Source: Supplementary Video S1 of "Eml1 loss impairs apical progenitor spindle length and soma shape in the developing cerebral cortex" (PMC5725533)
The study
The authors compare wild-type mice with HeCo mice, a spontaneous mutant lacking full-length Eml1, and examine microtubules and dividing progenitors in the developing cerebral cortex.

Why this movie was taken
It is the wild-type example of the live imaging used to measure microtubule growth. Neural progenitors were dissociated from E12.5 mouse cortices, co-transfected with EB3-mCherry and BLBP-EGFP, and filmed after two days in culture. EB3-mCherry (red) binds the plus ends of growing microtubules. EGFP, driven by a promoter active in radial glial cells, was used to choose clusters of interphase cells; only the red channel appears in the frames. Single panel, spinning-disk confocal, 63X objective; each frame is a projection of three planes, one frame per second for 2 min. The file has some repeated frames (150 frames, about 120 distinct). No clock or scale bar is seen in the first and last frames.

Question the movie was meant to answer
Where are EB3-labelled microtubule ends in these cells, and how do they move over time?

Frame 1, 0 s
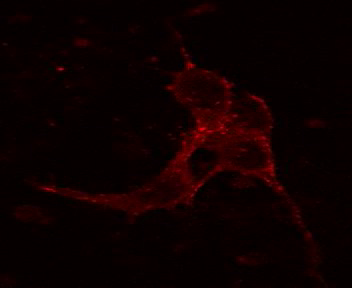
These mouse cortical progenitors, a small cluster of probably three or four touching cells, carry EB3-mCherry as a reporter of microtubule growth. From other work, EB3 binds the nucleotide-dependent cap of freshly added tubulin and leaves as that lattice matures, so a growing plus end carries a short comet that fades when growth stops. Microtubules in such cells arise from the centrosome and from non-centrosomal sites; they support the long processes, guide transport and help position the nucleus. The movie will test where ends grow, in which direction and how fast, giving the wild-type baseline for cells lacking full-length Eml1.

The cells look to be in interphase: dim, rounded regions, probably nuclei, are ringed by EB3-bearing cytoplasm, and no spindle is visible. Small EB3 puncta, probably plus ends, sit around these regions, along the cell margins and out into the long, thin processes, over a haze of what is likely unbound EB3. The strongest signal lies in the cytoplasm just beneath the uppermost cell body, where cells meet. It could be a centrosome sending out microtubules, or simply thicker, overlapping cytoplasm. One frame cannot separate growing ends from static spots, nor show direction; that needs the following seconds.

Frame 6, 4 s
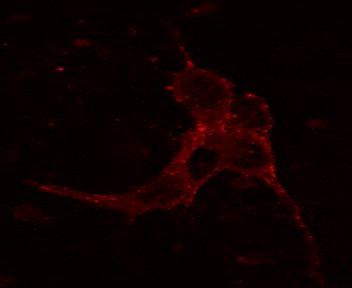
The microtubule ends in these progenitors appear to be turning over within seconds, while the cells themselves hold still. Many small EB3 puncta have changed place or brightness, whereas the cell outlines, the dim probable nuclei and a bright spot outside the cells have stayed put, so drift of the field is not the cause. Along the margin of the upper right-hand cell, a fairly continuous EB3 arc has become separate spots, and puncta now stand out along the shaft of the long leftward process. This fits some ends growing through and others losing their EB3 cap as they pause or shrink, though small focus shifts could contribute. I cannot yet follow one comet long enough to assign direction.

The strong focus beneath the uppermost cell body persists, unlike a single passing comet. That mildly favours a centrosome repeatedly seeding microtubules, but overlapping cytoplasm or an EB3 aggregate would also persist, and no radiating comets are resolved.

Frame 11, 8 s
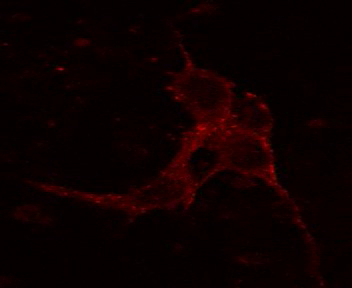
The progenitors hold two populations of EB3 signal: puncta that shift between successive images, as growing plus ends should, and spots that stay in place. The clearest mover lies where an arm of cytoplasm from the focus opens into the left cell body: one punctum sits slightly farther into the cell at each new image, although three images are few for a firm direction. Faint puncta elsewhere between the cell bodies and along the leftward process also change.

By contrast, two bright spots on the outer margin of the upper right-hand cell and one on a small projection of the uppermost cell barely move. In cultured neurons EB3 comets advance at roughly 0.1-0.2 micrometres per second [PMC12876149, PMC9617967], so these are poor candidates for freely growing ends. They may be EB3 aggregates, membrane folds or ends stalled at the cortex, which weakens my earlier reading of that margin as rapid turnover.

The focus beneath the uppermost cell persists, and its centrosomal identity is still a guess. The lower right-hand cell's probable nucleus looks clearer, possibly through a slight focus change.

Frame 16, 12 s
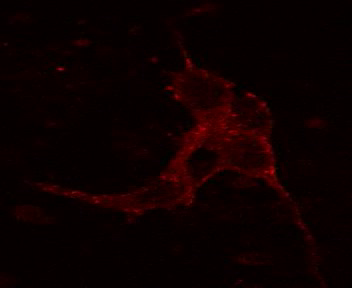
The left progenitor carries growing microtubule ends out of the arm below the focus and into its cell body. The punctum seen at the mouth of the arm has moved a little deeper by 12 s, where it lies beside a second, brighter one near the cell's upper edge. The likely direction is away from the focus, toward the leftward process, although the steps are small. Where the right-hand cells meet, a short EB3 streak also shifts slightly along their border between 10 and 12 s. Other puncta between the uppermost cell and the right-hand cells appear and fade without a path I can link, as expected for brief growth or for ends leaving the focal planes.

The spots on the upper right-hand cell's margin and on the uppermost cell's left edge remain in place, strengthening the case that they are not freely advancing ends. The focus beneath the uppermost cell holds its position but stands out less from the surrounding cytoplasm. Part of the change across the whole field at 12 s comes from video encoding, so the general softening there is not read as biology.

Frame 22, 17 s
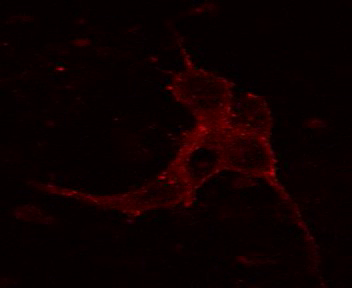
Just inside the left cell body, the progenitor has two bright EB3 ends by 16 s, and they are probably growing slowly away from the arm rather than flickering at one site. The deeper one has moved a little farther into the cell since 12 s, and the one on the upper edge has shifted slightly toward the process. The movement per image is small, and the picture at 17 s repeats that at 16 s, so it adds no evidence that they are stationary.

On the border of the two right-hand cells, the short streak advances toward the outer margin between 12 and 16 s, which fits an end growing beneath the contact. Other puncta where the cell bodies meet fade, either by losing their growing caps or by leaving focus.

The static spots now separate: the upper one on the right-hand margin and the one on the uppermost cell's left projection persist. The lower right-hand spot disappears by 16 s, while the lower left one begins to creep up the uppermost cell's edge toward the projection, so it too may be a growing end. The focus beneath the uppermost cell persists.

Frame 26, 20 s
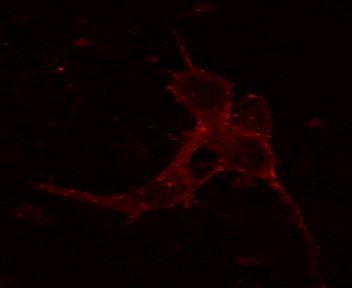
In the left cell body, the progenitor keeps both EB3 ends and they edge onward. By 20 s the deeper one has moved farther from the arm and the one on the upper edge has slipped slightly toward the leftward process, while both become dimmer. This fits slow growth with a weakening cap, or ends beginning to leave the focal planes, better than loss of the ends. On the uppermost cell, the lower spot on the left edge continues to creep toward the projection, probably as another growing end.

The punctum between the uppermost and upper right-hand cells brightens at 18-19 s and dims at 20 s but stays in the same place, so it belongs with the static spots.

Along the border of the two right-hand cells, a thin EB3 line becomes distinct at 20 s. As a streak had already been advancing along this border, several ends lined up beneath the contact are likely, although the border itself coming into focus could add to the line.

The upper right-hand margin spot and the focus persist. I should also correct my reading of all dim regions as probable nuclei: the darkest opening, near the left cell, is almost as dark as the background and is probably a gap between cells.

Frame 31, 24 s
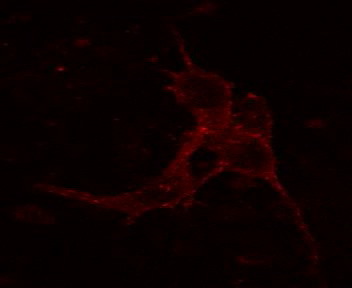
The two right-hand progenitors grow microtubule ends along their shared border toward its outer margin. The thin line of 20 s gives way by 22-23 s to short streaks lying parallel to the border, and by 24 s a bright spot stands near the border's outer end. The streaks have been moving that way since about 16 s, so growth beneath the contact explains them better than a static border coming into focus.

The left cell's deeper EB3 end has moved farther into the cell body by 24 s, and the spot creeping up the uppermost cell's left edge has almost reached the projection. At the base of the lower right-hand process the bright patch is lost by 22 s, while a spot just inside the process has shifted outward, so ends there probably grow toward the tip.

The focus beneath the uppermost cell stays in place and becomes more compact. The ends I can follow lead away from the region around it, which favours a microtubule-organising site nearby more than my earlier notes allowed. The upper right-hand margin spot persists.

New images come only about every two seconds here, the rest being repeats, so any persistence I read within a second or two means little.

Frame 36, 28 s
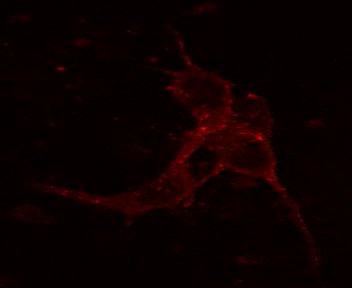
The two right-hand progenitors build up EB3 at the outer end of their shared border as growing ends arrive there. The spot brightens from 24 to 28 s, edges toward the cell margin and is among the strongest signals by 28 s, while streaks behind it advance along the border toward it. The ends probably slow or gather beneath the cortex where the border meets the margin; a small aggregate coming into focus is now less likely.

Beside the focus beneath the uppermost cell, a short EB3 streak appears at 26 s, pointing toward the right-hand cells, and by 28 s a thin curved line with a spot farther along replaces it. This fits growth away from the focus along the contact, although two images do not prove that it is one end.

In the left cell body, two puncta are conspicuous at 24-26 s. They dim by 28 s but can still be found, the deeper one again a little farther from the arm, so this end is still growing rather than dispersing. On the uppermost cell's left edge, the creeping spot reaches the projection at about 25 s.

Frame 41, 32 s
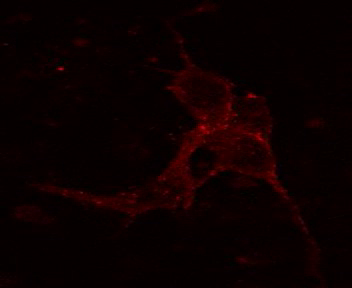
The progenitors show growing ends advancing at several sites at once, all away from the region where the cells meet. On the margin below the dark opening, a strong EB3 spot slides from the lower right-hand cell toward the left cell between 28 and 32 s. A fainter one moves up the uppermost cell's right edge, away from the neck, and another travels outward from the base of this cell's upper process. Different directions at the same moment rule out drift of the field and fit microtubules growing toward the margins and tips.

Beside the focus, a whole EB3 line brightens at 30 s, linking the focus to a bright end toward the right-hand cells, and by 32 s only scattered spots remain. The far end lies almost where it was at 28 s, so this one is brightening in place. Several ends along a shared bundle could do this, as could a cell contact passing through focus.

The outer end of the right-hand cells' border stays bright at 30 s, then weakens into a short streak, arguing against a stable aggregate. Fresh puncta also appear in the left cell body, probably new growing ends.

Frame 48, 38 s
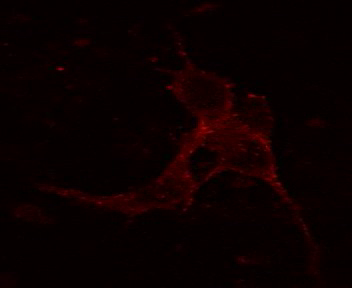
The progenitors extend microtubules out along their processes. In the uppermost cell's upper process a compact EB3 spot moves away from the cell body until about 36 s, then slows. In the left cell an end creeps from the cell body into the base of the leftward process, and spots travel down the right-hand process toward its tip. The spot on the margin below the dark opening moves a little nearer the left cell. Ends pointing to the process tips would give a plus-end-out array, useful for transport into the processes.

Between the focus and the right-hand cells, the focus stays compact until about 36 s, then loosens, and by 38 s short, roughly parallel streaks lie beside it. I cannot follow any one of these advancing, and their shared orientation and abrupt appearance could come partly from video encoding. The simultaneous softening of several structures at 36 s is best explained the same way.

The streak at the outer end of the right-hand cells' border breaks into smaller puncta along the margin by 38 s, fitting separate ends near the cortex. The upper right-hand margin spot persists, still a poor candidate for a freely growing end.

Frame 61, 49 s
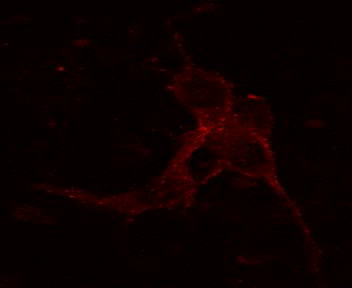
The progenitors' EB3 is busiest around the focus beneath the uppermost cell, where ends probably start growing and then climb into the neck. The parallel streaks of 38 s give way by 41-44 s to a loose cluster of puncta. At 47 s short streaks lie at several angles between the focus and the lower edge of the uppermost cell, and by 49 s a compact focus remains with scattered puncta above. Most of these streaks last only one or two images. On the neck's right side, however, a spot seen from about 42 s can be followed upward and outward until 49 s. Streaks at varied angles and one outward path both favour a nucleation site at or near the focus, although ends crossing in overlapping cells are not excluded.

On the inner edge of the arm, beside the dark opening, a bright EB3 spot holds nearly still from about 38 to 46 s, perhaps a paused end. In the left cell an end continues slowly into the leftward process.

The smoother EB3 arc around the lower right-hand cell's probable nucleus at 49 s coincides with a re-encoding of the video and is no evidence of turnover. The upper right-hand margin spot again persists.

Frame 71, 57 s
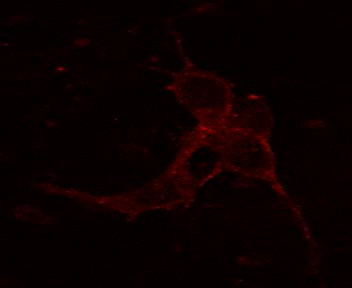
The uppermost progenitor continues to grow a microtubule end up the right side of its neck. The spot that left the neighbourhood of the focus at about 42 s climbs from there between 49 and 57 s and reaches the lower right edge of the cell body. An end also creeps along the base of the leftward process, toward the tip.

Near the outer end of the right-hand cells' border, EB3 builds into a bright patch by 53-55 s, then weakens by 57 s. This second build-up lies slightly farther along the margin than that of 28 s, so ends may gather over a stretch of cortex rather than at one fixed site; I do not see a clear arrival this time. At the corner where the lower margin meets the dark opening, another strong spot brightens at 52 s without moving much.

The margins become slightly more prominent against the cell interiors between 49 and 57 s, and the rim of the uppermost cell looks crisper, which a small focus shift would explain. The left cell body keeps many puncta, so growth in the interior has not stopped.

The focus and the upper right-hand margin spot persist. The opening beside the left cell remains nearly as dark as the background, supporting my reading of a gap between cells.

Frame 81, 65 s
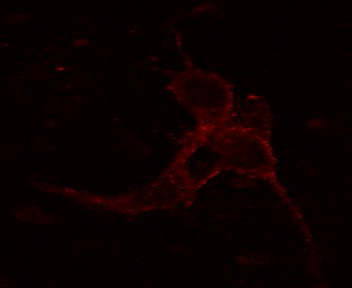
The right-hand progenitors again grow ends along the contact between them, moving outward from the focus side. From about 58 s an EB3 line lies along this border, and by 65 s it is a row of short streaks that have advanced toward the outer margin. As at 16-28 s, this fits successive ends growing beneath the contact, here with a visible direction.

On the lower margin beside the dark opening, the strong spot begins to move from the corner toward the left cell. The spot that climbed the uppermost cell's neck reaches its right edge by about 60 s and then stays there, as if growth had stalled at the cortex.

The arm joining the left cell body to the focus looks smooth at 61 s and beaded with spots by 65 s. Part of this step is video encoding, which softens the picture near 60 s, but separate ends on microtubules bundled in the arm would also appear as beads. The focus stretches into a short streak at 58 s, is compact again by 62-63 s, then blends into nearby puncta.

Faint signal inside the dark opening slightly qualifies my gap reading: thin or out-of-focus cell material may cross it.

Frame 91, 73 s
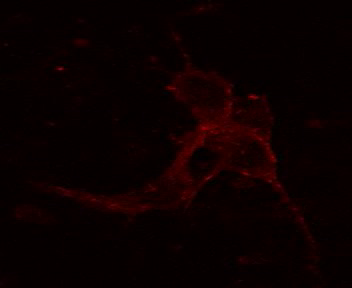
The progenitors' clearest growing end now runs along the lower margin beside the dark opening. The bright spot there at 66-67 s does not hold its place: it slides steadily down the margin toward the left cell, dimming slightly, through 73 s. A second spot brightens at the base of the lower right-hand process by 69 s and fades. A third becomes distinct midway along the lower right-hand cell's lower edge by 73 s. These two are separate from the travelling end, so several microtubules grow beneath this cortex.

In the arm, an EB3 spot moves down from the focus side toward the left cell between 68 and 73 s. Along the right-hand cells' border, the row of streaks breaks up while the leading ones continue toward the outer margin.

A thin oblique streak between the uppermost cell and the right-hand cells is visible at about 70 s and gone by 73 s, without visible advance.

By 73 s the leftward process shows streaks along its shaft, which fits ends following aligned microtubules, while the arm looks smoother, an appearance that video encoding at this moment may exaggerate. The focus persists.

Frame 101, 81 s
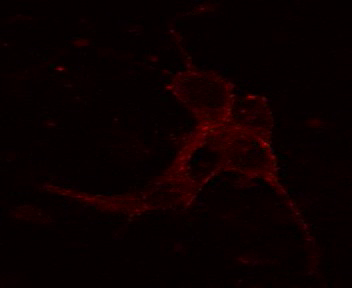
The right-hand progenitors deliver growing ends to the outer end of their shared border. EB3 streaks advance along the border between 73 and 80 s, and a spot at its outer end moves along the margin and brightens until, by 81 s, it is among the strongest signals. After the build-ups of 28 s and 53-55 s this third one has visible arrivals, so ends probably grow in and then slow beneath the cortex. It comes to rest farther along the margin than the first two, so the site is a stretch of cortex rather than a point. Just below it, the margin becomes beaded at 75-77 s, with a tiny EB3-bearing projection that is hardly visible by 81 s.

In the arm, a spot continues down the side of the dark opening toward the left cell, and by 81 s several spots line it. Midway along the lower right-hand cell's lower edge, the spot stays put until about 76 s, then shifts slightly toward the right-hand process as it fades.

Beside the focus, two short, nearly parallel streaks at 75 s are gone by 77 s, too brief to follow. The uppermost cell's rim sharpens by 81 s, so a focus shift may contribute.

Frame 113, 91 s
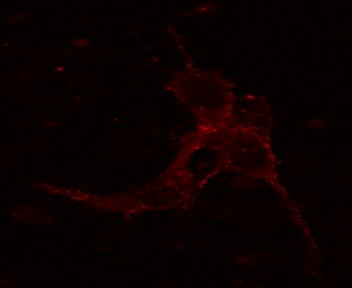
In the leftward process, the progenitor grows microtubule ends toward the tip. EB3 spots move along the shaft between about 82 and 91 s, and the one that becomes a bright short streak by 91 s has advanced toward the tip rather than brightening in place.

In the arm beside the dark opening, the spot continues down toward the left cell until about 89 s. On the lower margin another end lingers, then starts to move toward the left cell. All these paths lead away from the region around the focus.

At the outer end of the right-hand cells' border, the bright spot dims after 84 s but stays where it came to rest at 81 s. Ends that stalled beneath the cortex and are losing their caps would fit, as would an EB3-rich spot now fixed there; its persistence in one place means an aggregate cannot be excluded.

Beside the focus beneath the uppermost cell, EB3 forms short streaks at 86-88 s and a curved line toward the right-hand cells at 89 s. The orientation is that of 26-30 s, so ends probably regrow along an aligned path there. The lower right-hand cell's probable nucleus gains a clearer rim by 89-91 s, so focus may contribute.

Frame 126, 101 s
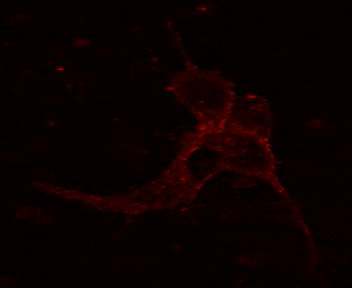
The uppermost progenitor now grows microtubule ends from beside the focus up into its neck. The focus stays single until about 96 s. By 98-100 s short streaks lie beside it on both sides of the neck, pointing up into the cell body and roughly across the path used at 86-91 s. A spot on the neck's left side can be followed a little way upward between 94 and 101 s, and by 101 s a clear EB3 line runs along the right side. Growth along two differently oriented paths from one place favours a nucleation site at or near the focus, although overlapping cells could still mix their microtubules there.

At the outer end of the right-hand cells' border, the spot that came to rest at 81 s remains. From about 96 s a new, fainter spot lies a little way in from the margin and moves toward it, so by 100-101 s the site holds a cluster. This is another end arriving where an earlier one had stalled, rather than a wholly new build-up.

In the left cell, scattered puncta replace the dim, probably nuclear region outlined at 91 s, while the streak in its process fades. Growth in the cell body or a focus shift could explain both.

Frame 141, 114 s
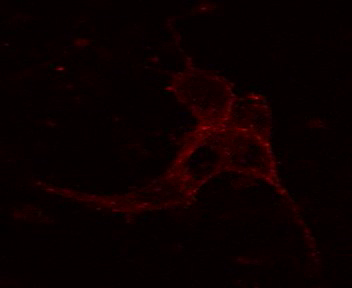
The progenitors now show growing ends moving along the border where the uppermost and right-hand cells meet. A thin EB3 line sharpens along this path by 112 s, and its brightest stretch, partway along and separate from the focus, shifts away from the focus between 110 and 114 s. This is the path used at 26-30 s and 86-91 s, and the forward movement favours an end growing along aligned microtubules over a contact merely coming into focus.

In the neck, the separate spots blur together by 104-105 s, but one on the left side continues upward for a few seconds and another climbs the right side to about 109 s. Some ends there therefore keep growing while others lose their caps.

At the outer end of the right-hand cells' border, the spot seen approaching at 101 s reaches the margin by 106-107 s and joins the resident spot, which brightens to about 109 s and then dims without moving. Repeated arrival beneath the cortex explains this best.

The arm beside the dark opening shows a lengthwise EB3 streak by 114 s, fitting microtubules bundled along it. The upper right-hand margin spot persists, shifting only slightly along the margin.

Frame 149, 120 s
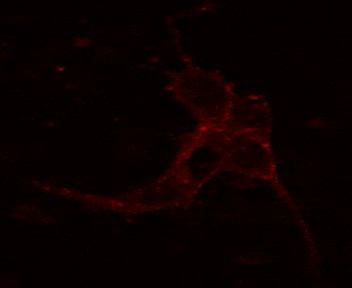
The progenitors go on growing microtubules outward to the end of the movie. On the path from the focus along the right-hand cells, the bright stretch moves a little farther from the focus between 114 and 119 s while spreading into a longer line. At the foot of the upper process, a spot edges into the process.

At the outer end of the right-hand cells' border, the resident spot dims slightly, then is compact and bright again by 119-120 s. It has held one position since 81 s, so this is brightening of a persistent site where ends have been seen to arrive, not a new structure. The bright stretch on the path is still well short of it, so the two are not one end travelling outward.

On the uppermost cell's right edge, a streak at 116-117 s fades and a separate spot appears farther up by 119 s, fitting brief cortical growth. The left cell's lower margin smooths, possibly through focus.

The focus and upper right-hand margin spot persist to the end. In this wild-type cluster, growing ends move mostly away from the region where the cells meet, toward margins and process tips. Speed cannot be calibrated without a scale, and the focus remains a probable organising site whose identity nothing here labels.

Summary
These wild-type progenitors keep their overall shape while microtubules grow outward inside them. EB3 marks the growing cap of a microtubule [PMC6398475], so a moving punctum reports an end in growth. Ends moved from the arm below the focus into the left cell body (0-28 s), along the lower margin beside the dark opening (28-38 and 64-74 s), up the neck (42-60 and 94-109 s), along the right-hand cells' border (16-28, 58-80 and 96-107 s) and out along all three main processes. The probable nuclei stayed poor in signal, and no spindle appeared. At the border's outer end EB3 rose near 28, 53-55 and 81 s; from 81 s a spot stayed there, brightening again near 109 and 119-120 s. The focus and the upper right-hand margin spot persisted throughout. The file holds about 60 distinct images, one every two seconds on this clock. Whole-field softening every 12 s is video encoding, and the general dimming after 0 s probably reflects bleaching.

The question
The movie largely answers it. EB3-labelled ends lie in the cytoplasm around the probable nuclei, along margins and cell contacts, and in the processes. Over time they move mainly away from the place where the cells meet: among displacements that could be followed over at least six images, 78 led away from the focus and 11 toward it, whereas images in random order give about 20 each way. In the processes most ends ran toward the tips, so growing plus ends point outward. The authors' companion movie of the left cell, with hand-drawn tracks, also shows ends running from the arm into the cell body and toward the process tip. Speed is not settled: no scale bar is shown, and if the distinct images are really one second apart, all times halve. Many puncta last only an image or two, so growth lifetimes are uncertain. Without mutant cells here, Eml1's effect cannot be judged.

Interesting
1. Outward growth centres on the region of the focus, and streaks leave it toward the neck, the arm and the cell contact. A centrosome or another nucleating site, such as Golgi, could lie there; in intact apical progenitors the Golgi is not beside the centrosome [PMC4754753]. On the lower margin, ends run both ways from the inner corner of the lower right-hand cell, so more than one origin is possible. I am fairly sure of the outward direction, less of the source. Centrin, gamma-tubulin and Golgi co-labelling, with regrowth after nocodazole washout, would distinguish these.

2. Ends travel along the right-hand cells' border and stop where it meets the margin, at positions that shift slightly outward from 28 to 81 s. They may be captured or slowed beneath the cortex. I am fairly sure of the arrivals at 16-28, 72-81 and 96-107 s, less of the cause. Membrane, junction and CLASP markers, or low-dose nocodazole, could test it.

3. Spots on the upper right-hand margin and the uppermost cell's left projection last nearly the whole movie. They may be EB3 aggregates, membrane folds or stalled ends; EB3 forms condensates readily in other cells [PMC12661437], and one end crept to the projection by 25 s. I am fairly sure they are not freely growing ends. Photobleaching recovery, a tubulin label and nocodazole would show whether their EB3 exchanges and needs microtubules.

